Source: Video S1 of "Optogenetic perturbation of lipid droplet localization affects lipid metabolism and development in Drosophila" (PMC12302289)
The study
The authors build a light-controlled tool, "Opto-LDs", meant to link lipid droplets (LDs) to motor proteins through the CRY2/CIBN pair, which binds under blue light, and use it in cultured cells and in Drosophila.

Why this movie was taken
It tests the kinesin version of the tool in a live COS-7 cell. The cell expresses PLIN2(1–191)-mCherry-CRY2 (red/orange, marks LD surfaces) and KIF5A-EGFP-CIBN (green, a truncated kinesin motor). Single panel, time-lapse confocal. Labels in the frames give the cycle and light condition. Stated protocol: 50 min of blue light (5 mW 488 nm laser, 60-s interval), 80 min of dark, then another 50 min of blue light. In the dark only the 561 nm laser was used (120-s interval), so the green channel is not excited then. Clock is hours:minutes, from 00:00 to 03:00; playback 10 frames per second. Scale bar 10 µm.

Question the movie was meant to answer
Does the position of LDs in the cell change during blue light and during darkness, and if so how, and does the second light period resemble the first?

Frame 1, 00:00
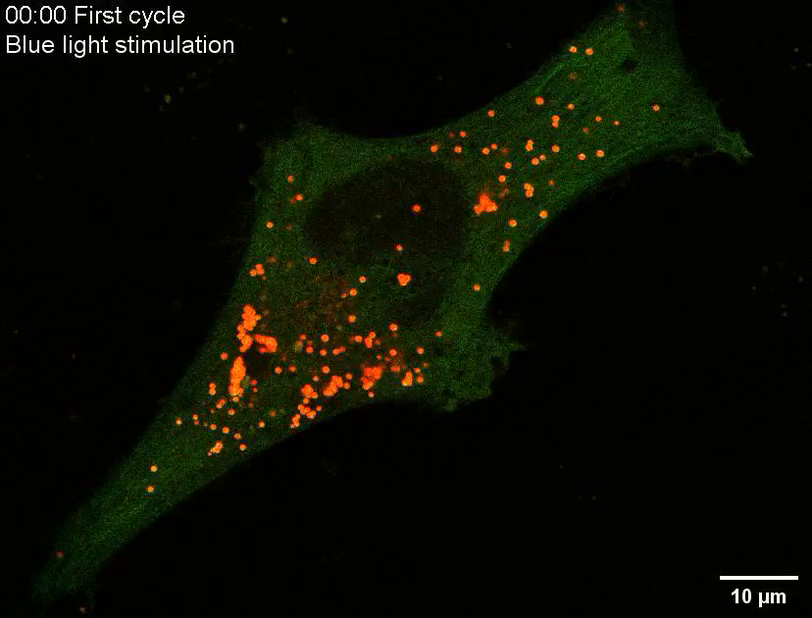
This COS-7 cell stores neutral lipid in droplets, each a lipid core under a phospholipid monolayer, to which PLIN2(1–191) anchors CRY2. In the cytoplasm is a truncated KIF5A that carries CIBN. Kinesin-1 walks toward microtubule plus ends, which in cells like this mostly point outward from the centre. Blue light makes CRY2 bind CIBN, so it should yoke motors to droplets; in darkness CRY2 reverts within minutes in other work, and the link should loosen. The experiment asks whether recruited motors can override the droplets' normal balance of kinesin, dynein and tethering to other organelles, and whether darkness undoes this.

At the first blue exposure the cell is essentially in its starting state. PLIN2 marks many separate droplets and several tight clumps, most densely packed beside the nucleus at the base of one long arm, with others scattered through the opposite arm. The outer parts of both arms hold few droplets. KIF5A fills the cytoplasm, is largely excluded from the nucleus, and looks faintly fibrous in the arms, possibly from microtubule binding. It has not piled up at the tips, and any early recruitment to droplets cannot be judged beneath the strong PLIN2 signal. The clumps may be harder to move than single droplets, because their members could hold one another back.

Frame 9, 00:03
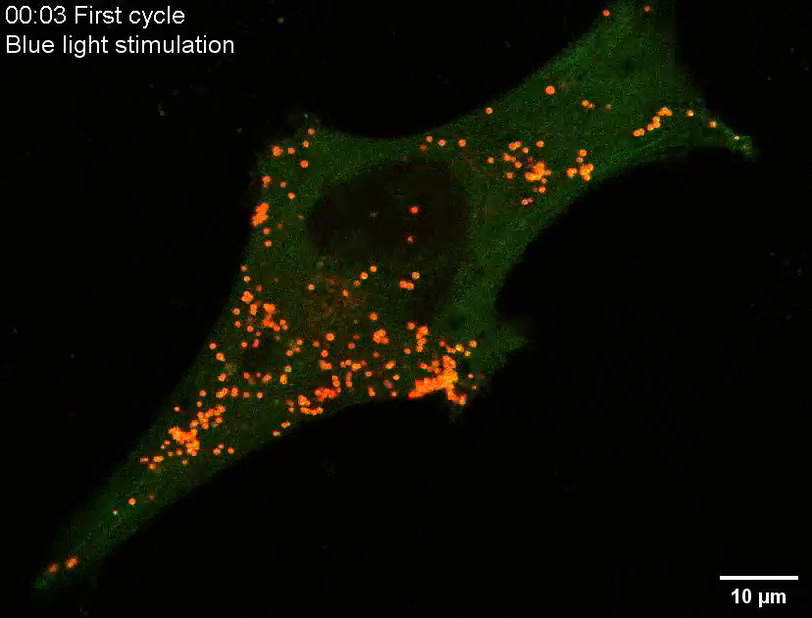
Blue light is already driving the droplets outward, as expected if CRY2 on their surfaces has captured CIBN-tagged KIF5A. Within a minute the clumps beside the nucleus loosen and shift. By 00:03 one mass has advanced down the long arm, another has gathered behind the small ruffled protrusion, droplets line the flank and corner beside the nucleus, and a few reach the long arm's tip and a pointed side corner of the opposite arm, which itself runs on beyond the imaged field. The leading droplets carry clearly more EGFP signal over their PLIN2 than those left inside, which supports motor recruitment. Cytoplasmic KIF5A dims along the long arm but not beside the nucleus, so simple bleaching does not explain it; motors may be leaving with the droplets, or the arm may be thinning.

Movement toward several separate edges at once fits plus-end transport on a radial microtubule array better than drift or cell shape change, since the outline barely moves. The mass entering the long arm covers roughly 12 µm in three minutes, well below kinesin-1's usual speed, so probably motors pause or work against dynein and tethers. Clumping has proved less of a barrier than I suggested. The few droplets over the nucleus lag, perhaps lacking tracks or enough motors.

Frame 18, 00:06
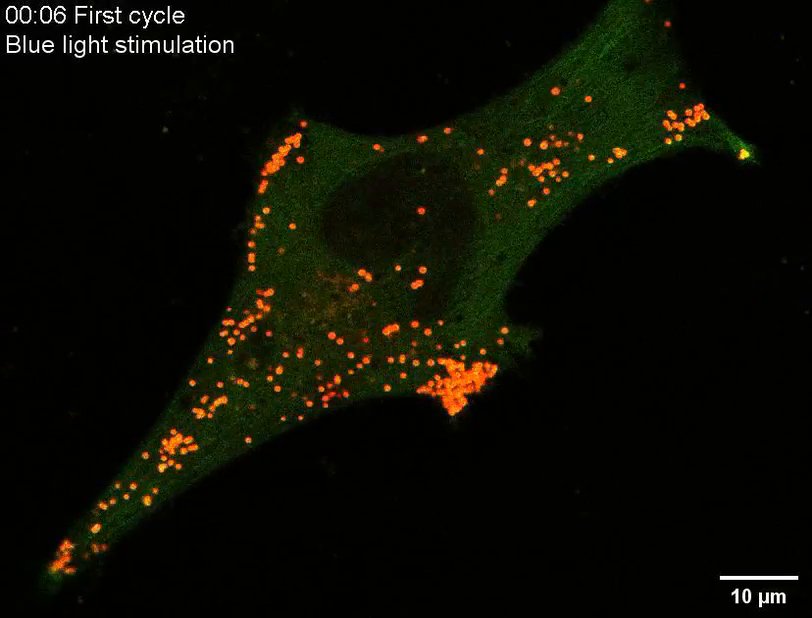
Motor-bearing droplets are now reaching the ends of their routes and piling up there, while the region around the nucleus keeps thinning out. Between 00:03 and 00:06 the long arm's tip goes from a couple of droplets to a cluster, and the mass behind the ruffled protrusion grows and compacts against the cell edge. Flank droplets run along the edge, partly in single file, and collect at the corner beside the nucleus, suggesting shared microtubule tracks. In the opposite arm, a string bunches before the pointed side corner.

At that corner's point, KIF5A signal relative to PLIN2 has become about twice that of the droplets just behind, probably because motors accumulate near plus ends, with or without cargo. The clumps probably form where tracks run out; light-induced CRY2 oligomerization, known from other work, could also help droplets stick together.

Transport remains uneven: a cluster midway down the long arm barely shifts while droplets spread ahead of it, so crowding may still slow some of them. A few droplets over and beside the nucleus also stay behind.

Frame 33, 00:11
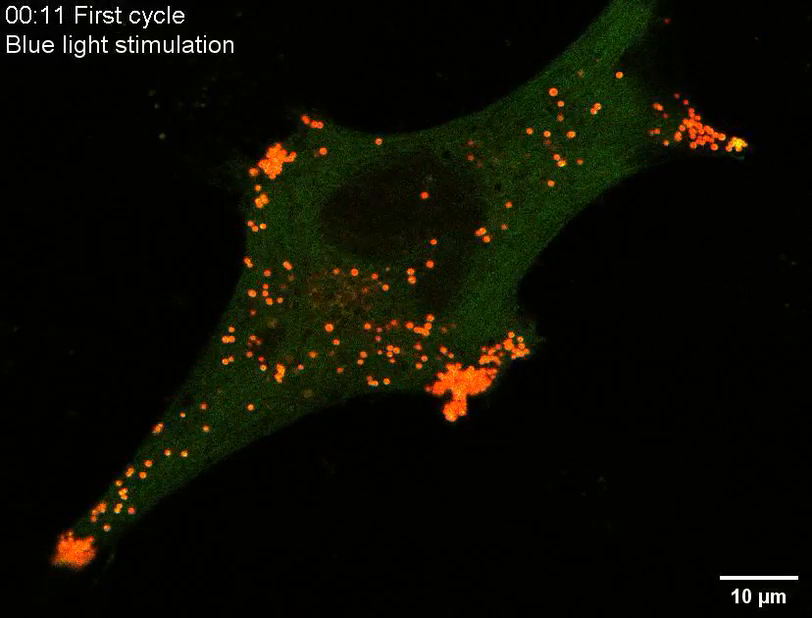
Kinesin-driven delivery continues, and the cell is now sorting its droplets into peripheral stores and a slower interior pool. The cluster midway down the long arm, which I described as barely shifting, breaks into a trail that feeds a compact mass at the tip, so crowding delayed these droplets rather than trapping them. In the opposite arm, droplets fill the pointed side corner, where KIF5A stays strong relative to PLIN2 at the very point, while the cytoplasm joining this corner to the arm begins to thin. Droplets that lined the corner beside the nucleus draw into a ball, and the mass near the ruffled protrusion sends a branch into it by about 00:08, while the rest packs tighter against the edge.

Arrivals probably pack because motors keep pushing where tracks end; droplet-to-droplet adhesion could contribute. The droplets remaining between the nucleus and this mass thin out only slowly, perhaps with fewer motors, stronger dynein pull or ER tethers. The diffuse PLIN2-channel haze beside the nucleus stays put, so the cell's contents are not simply being swept outward.

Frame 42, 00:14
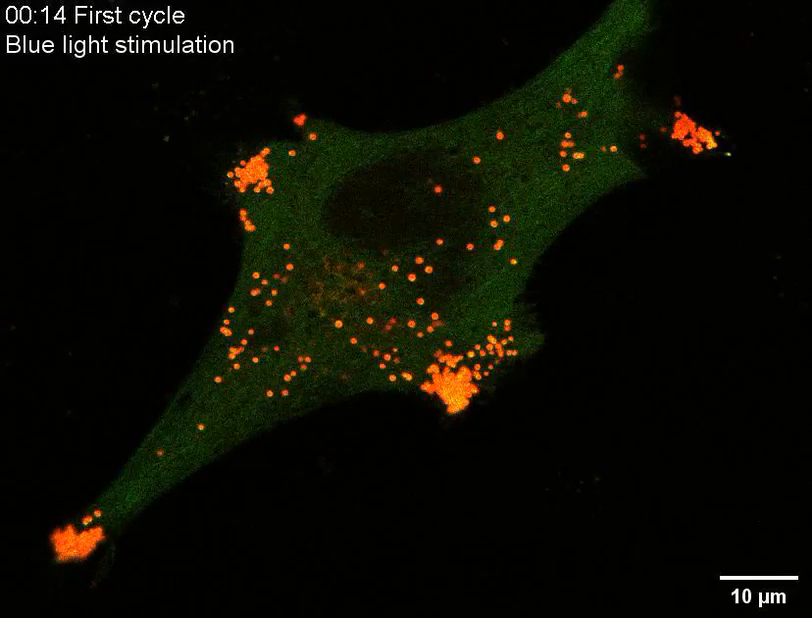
Kinesin transport has nearly emptied the long arm. Most of the trail between nucleus and tip is gone by 00:12, leaving a few stragglers and a larger tip mass. Clearing some 10 µm or more within about a minute is faster than the average I estimated early on, which suggests that release from the crowded interior, more than motor speed, limits delivery.

The peripheral stores are also reshaping. Flank droplets join the ball at the corner beside the nucleus, and the main mass pulls in its outward lobe while its branch toward the ruffles loosens into separate droplets, so adhesion there is at best partial. In the opposite arm, the cytoplasm around the side corner fades until the condensed store looks almost cut off from the arm. The store's outer end draws back a few micrometres, leaving a thin KIF5A-rich thread that shrinks to a spot. Probably this corner is retracting or lifting and carrying its cargo back, rather than dynein taking over.

Interior droplets persist, and the one over the nucleus barely moves, consistent with a pool poorly engaged with tracks or motors.

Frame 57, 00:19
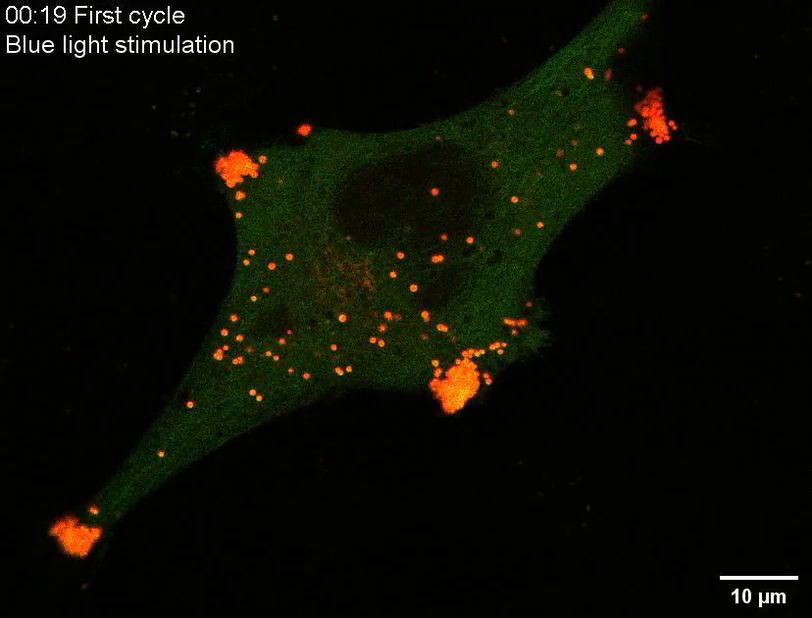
Kinesin-driven export has slowed to a trickle, and most droplets now sit in compact peripheral stores. The ball at the corner beside the nucleus takes in most nearby flank droplets and rounds up. Many droplets strung toward the ruffles also join the main mass, which opens a gap around 00:18 and closes it by 00:19, so packed droplets still rearrange rather than fuse into one body.

In the opposite arm, the side-corner store draws back another 4–5 µm while the loose group behind it disperses, apparently partly toward the store. Droplets near the nucleus also spread into this arm. Inward movement of this store alone favours a retracting corner over a general switch to dynein. KIF5A no longer looks strong relative to PLIN2 there, unlike in the main mass; motors may have left with the lost thread, or the store may have shifted focus.

Scattered interior droplets still linger despite continued light, so recruitment or track access probably differs between droplets.

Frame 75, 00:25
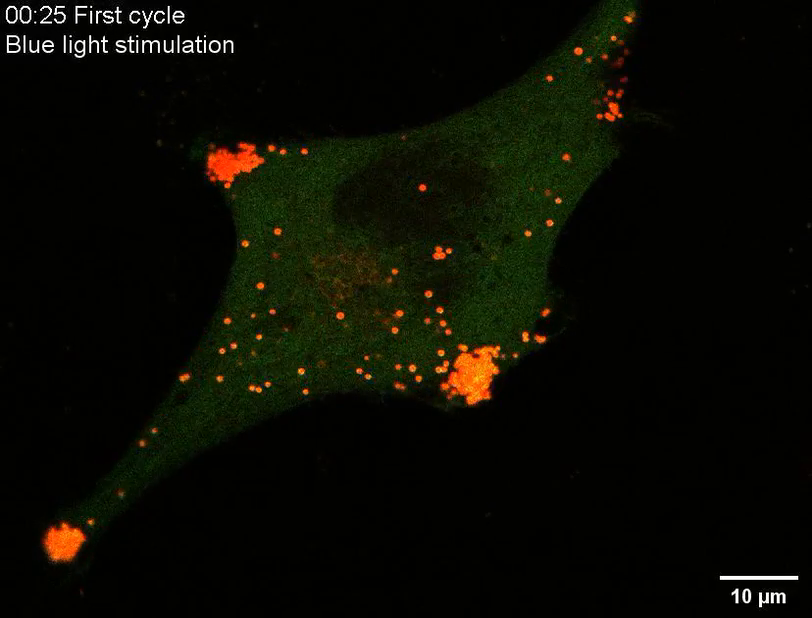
Kinesin-loaded droplets appear to be taking a new outward route after one peripheral end point failed. In the opposite arm, the retracted side-corner store stretches along the cell edge from about 00:21, and by 00:22–00:24 droplets string up to where the arm leaves the imaged field. By 00:25 only a loose handful remains. The retracting corner probably brought droplets within reach of microtubules running farther along the arm; some may also have left focus. Such dispersal argues against fusion or permanent adhesion.

The other stores persist: the long-arm mass rounds up while a few stragglers enter behind it, and the corner ball beside the nucleus broadens as edge droplets approach. The main mass rearranges and shifts inward slightly, perhaps with its local edge. The interior pool barely shrinks and the droplet over the nucleus hardly moves, so continued light still does not mobilise every droplet.

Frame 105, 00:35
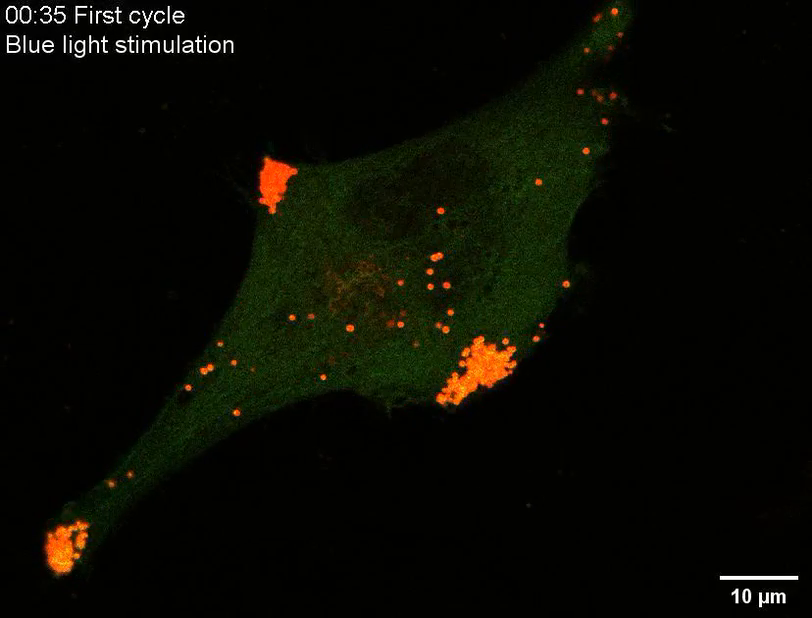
Kinesin is now draining much of the interior pool that earlier seemed stuck. Between 00:25 and 00:35, droplets thin out between the nucleus and the base of the long arm and along the edge leading to the main mass. Some gather at the arm's base, and small groups run down it to the tip. My view of this pool as poorly engaged was too strong: many of its droplets were probably slow to gain enough motors or a usable track. A column beside the nucleus still lingers.

The stores also adjust to where their edges lie. The corner ball absorbs its flank droplets by about 00:28, then moves some 6 µm inward as the cell corner retracts, so this is not reversed transport. It stays poorer in KIF5A relative to PLIN2 than the main mass, perhaps holding fewer motors or lying at another focal height. The main mass takes in neighbours and spreads along the edge by 00:35. At the long-arm tip, latecomers form a separate lobe around 00:33, again suggesting packing rather than fusion.

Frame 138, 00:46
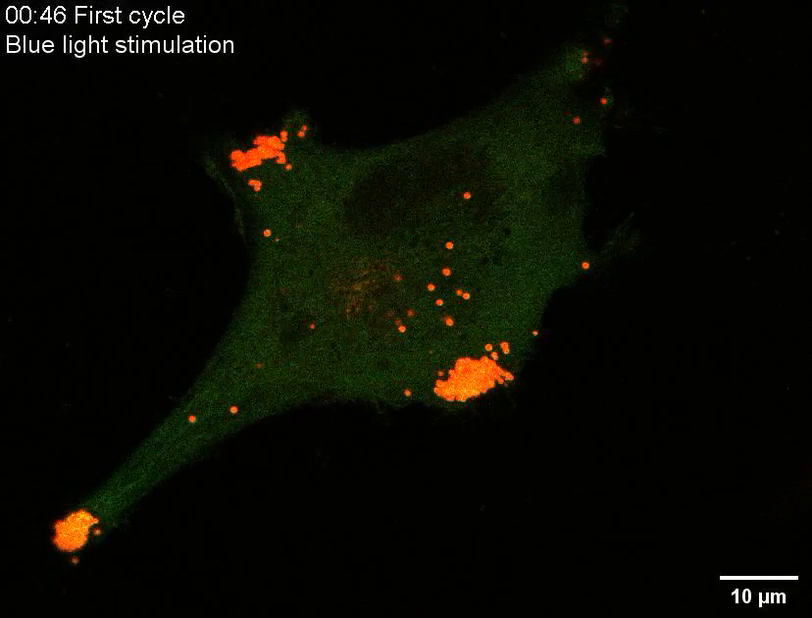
Kinesin-held droplets are following the cell edge as it remodels. The corner store beside the nucleus first elongates and slips a few micrometres inward along the flank. A thin protrusion then appears at this corner around 00:40, and droplets leave the store in single file toward it. By 00:46 most of the store has shifted about 7 µm outward and spread across the protrusion's base. Microtubules probably grew into the new protrusion and reopened the outward route. Passive carriage with the edge may add to this, but the leading file argues for transport.

Export otherwise nears completion. Most droplets at the base of the long arm clear, and the tip store rounds up, its lobe absorbed, while the narrowing tip draws back some 3 µm. The opposite arm retracts too: until about 00:40 it ran beyond the imaged field, but by 00:43 its bulk ends at least 6 µm inside, with only faint remnants beyond. It also holds fewer droplets, so some have probably left the focus or field with it. About ten droplets beside the nucleus still shuffle without net export, so a small resistant pool does exist, probably short of motors, held by tethers or balanced by dynein.

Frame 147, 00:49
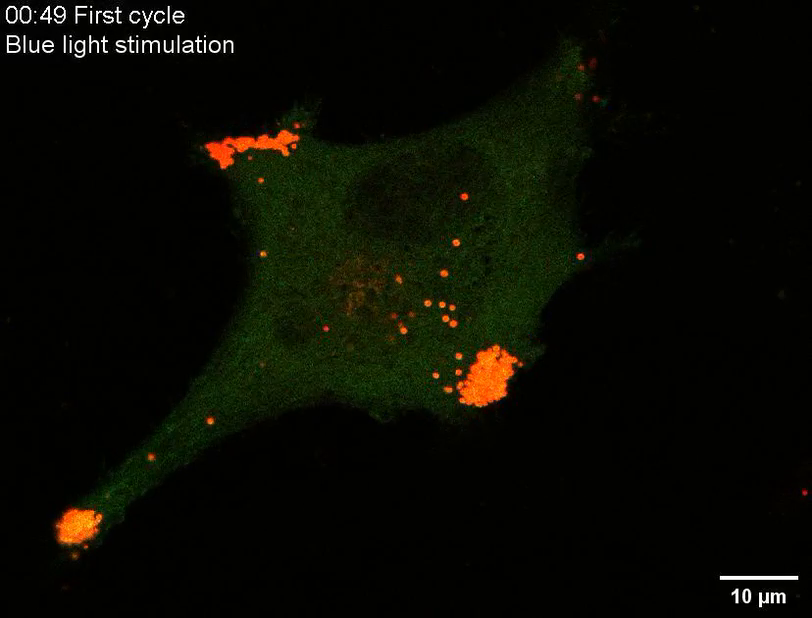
Kinesin keeps the droplets at the edge as the first light period nears its end, while the stores still reshape. At the corner beside the nucleus, the store splits at 00:48 into a larger mass at the old corner and a smaller one at the new protrusion, and by 00:49 a chain joins them again. Droplets are probably pulled toward two microtubule end points, which corrects my picture of the whole store heading to the protrusion; the split and rejoining argue against rigid adhesion.

The main mass compacts toward the neighbouring edge and leaves a few droplets on its inner side. In the long arm, two stragglers still move outward, the leader by about 7 µm in three minutes at a nearly even pace. That is far below kinesin-1's usual speed, so this droplet is probably slowed by drag, opposing dynein or frequent pauses too short to resolve.

The resistant interior pool makes no clear net progress.

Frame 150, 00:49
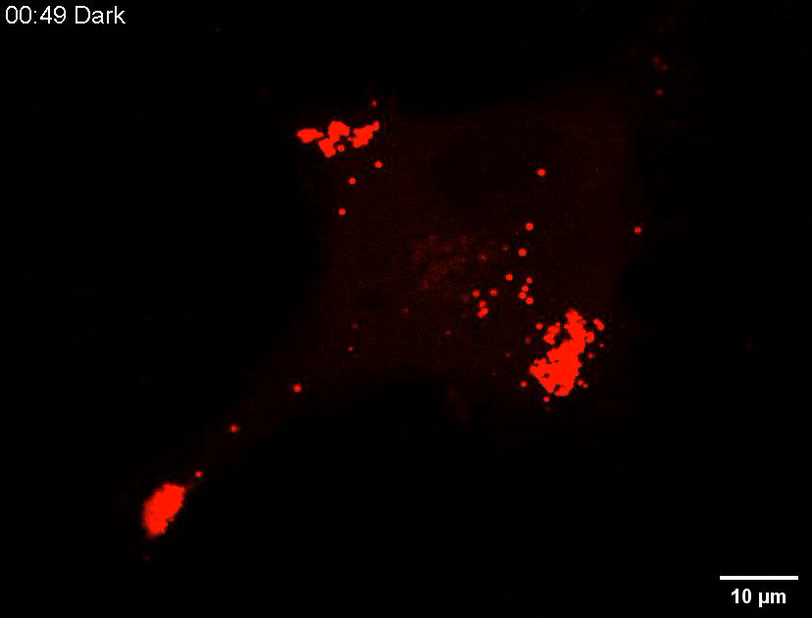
The end of blue light does not release the droplets at once. Most remain in peripheral stores, but these begin to loosen. The whole cell has shifted in the field with the switch in acquisition, so I judge movement against the interior droplets, which kept their arrangement. The main mass stays in place but opens gaps and has loose droplets around it. The corner store beside the nucleus breaks into several clumps and sits about 2 µm further inward, with an extra droplet on its inner side, and another trails the long-arm store.

This may reflect weakening CRY2–CIBN links, although the stores also rearranged in light and the corner may be retracting. The two arm stragglers no longer advance, perhaps slipping back 1–2 µm, close to my alignment error; nothing yet shows dynein-driven return. The unchanged clock reading gives no reliable interval for a rate. KIF5A is not excited in darkness, so its missing signal says nothing about detachment.

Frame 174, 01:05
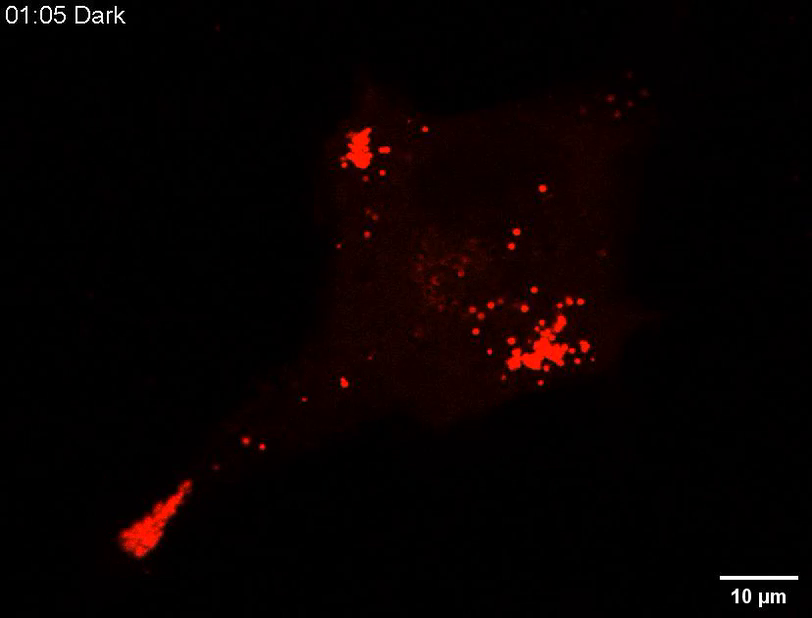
Darkness is loosening the peripheral stores, and some droplets have begun a slow inward return, as expected if CRY2 reverts and releases the kinesin. In the long arm, two stragglers creep toward the cell body, about 6 and 9 µm in 16 minutes, the faster one passing a third that barely moves. This supports the reversal I could only suspect at the switch. The tip store stretches a tail inward, while its outer end advances about 3 µm, perhaps with the tip itself.

The main mass sheds droplets and opens into branches, its bulk shifting a few micrometres inward. The corner store shrinks as its edge retracts, but it also sheds droplets down the flank, so retraction alone is not enough. Droplets in the opposite arm also lie farther in.

Such slow return probably reflects short dynein runs, residual kinesin or random motion after release. Droplet adhesion or crowding may hold the cores together, and few droplets have reached the nucleus yet.

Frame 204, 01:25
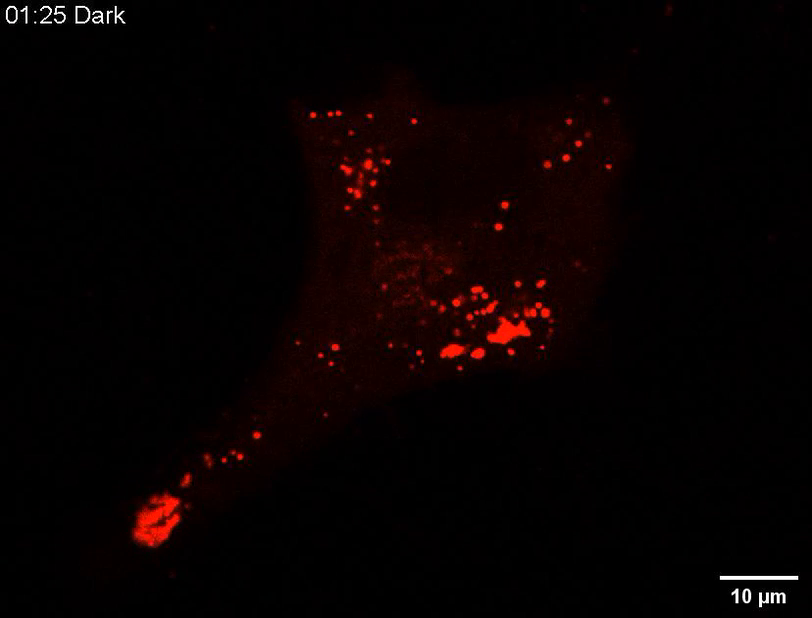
With the kinesin link presumably gone, the droplets spread back into the cell instead of returning in a synchronized wave. The corner store beside the nucleus breaks into clumps by 01:11 and is mostly separate droplets by 01:25, so adhesion did not hold this core together as I suggested it might. Most lie inward of the old mass, but a short file reaches the outer corner, which fits a restored balance between dynein and the cell's own kinesins better than dynein alone; in related COS1 cells, droplets normally travel both ways on these motors (PMC4976208).

The main mass also splits, and single droplets appear between it and the base of the long arm. Its inward shift is small once the cell's own drift is allowed for. Droplets in the opposite arm lie roughly 6 µm farther in.

The long arm recovers most slowly: the store's tail separates into a trail of droplets, but the core keeps together and the nearby stragglers barely advance. The arm itself begins to extend again, so by 01:25 a faint tip reaches about 7 µm beyond the core. The droplets do not follow it, as expected if they are no longer tied to an outward motor. Crowding or scarce tracks probably limit their return.

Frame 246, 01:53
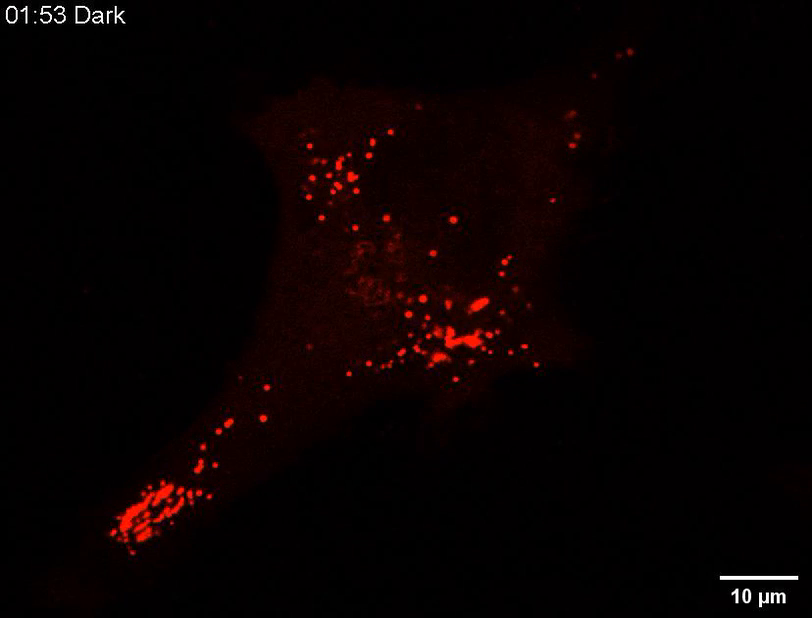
Released droplets continue to disperse, and the tightest store, in the long arm, is now unpacking too. Its core stretches from about 7 to 13 µm between 01:33 and 01:53 and resolves into droplets in rows along the arm, with a trail reaching inward. Slow unpacking of a crowded mass, probably along parallel microtubules, fits this better than lasting adhesion. The store's outer end hardly shifts relative to the nucleus, so spreading exceeds net return. Meanwhile the arm widens and its faint tip grows to more than 11 µm beyond the outermost droplets; they leave this new territory empty, which supports loss of the motor link.

The main mass breaks up, partly regroups around 01:43 and branches again, while files extend toward both the long arm and the opposite corner. Droplets beside the nucleus near the former corner store thin out at the edge, and some approach the PLIN2 haze. The two droplets at the nucleus separate and shift about 3 µm toward this haze.

The opposite arm shows no further clear inward movement once cell drift is allowed for. Together this looks like restored two-way transport with a weak inward bias, rather than dynein-driven collapse to the centre.

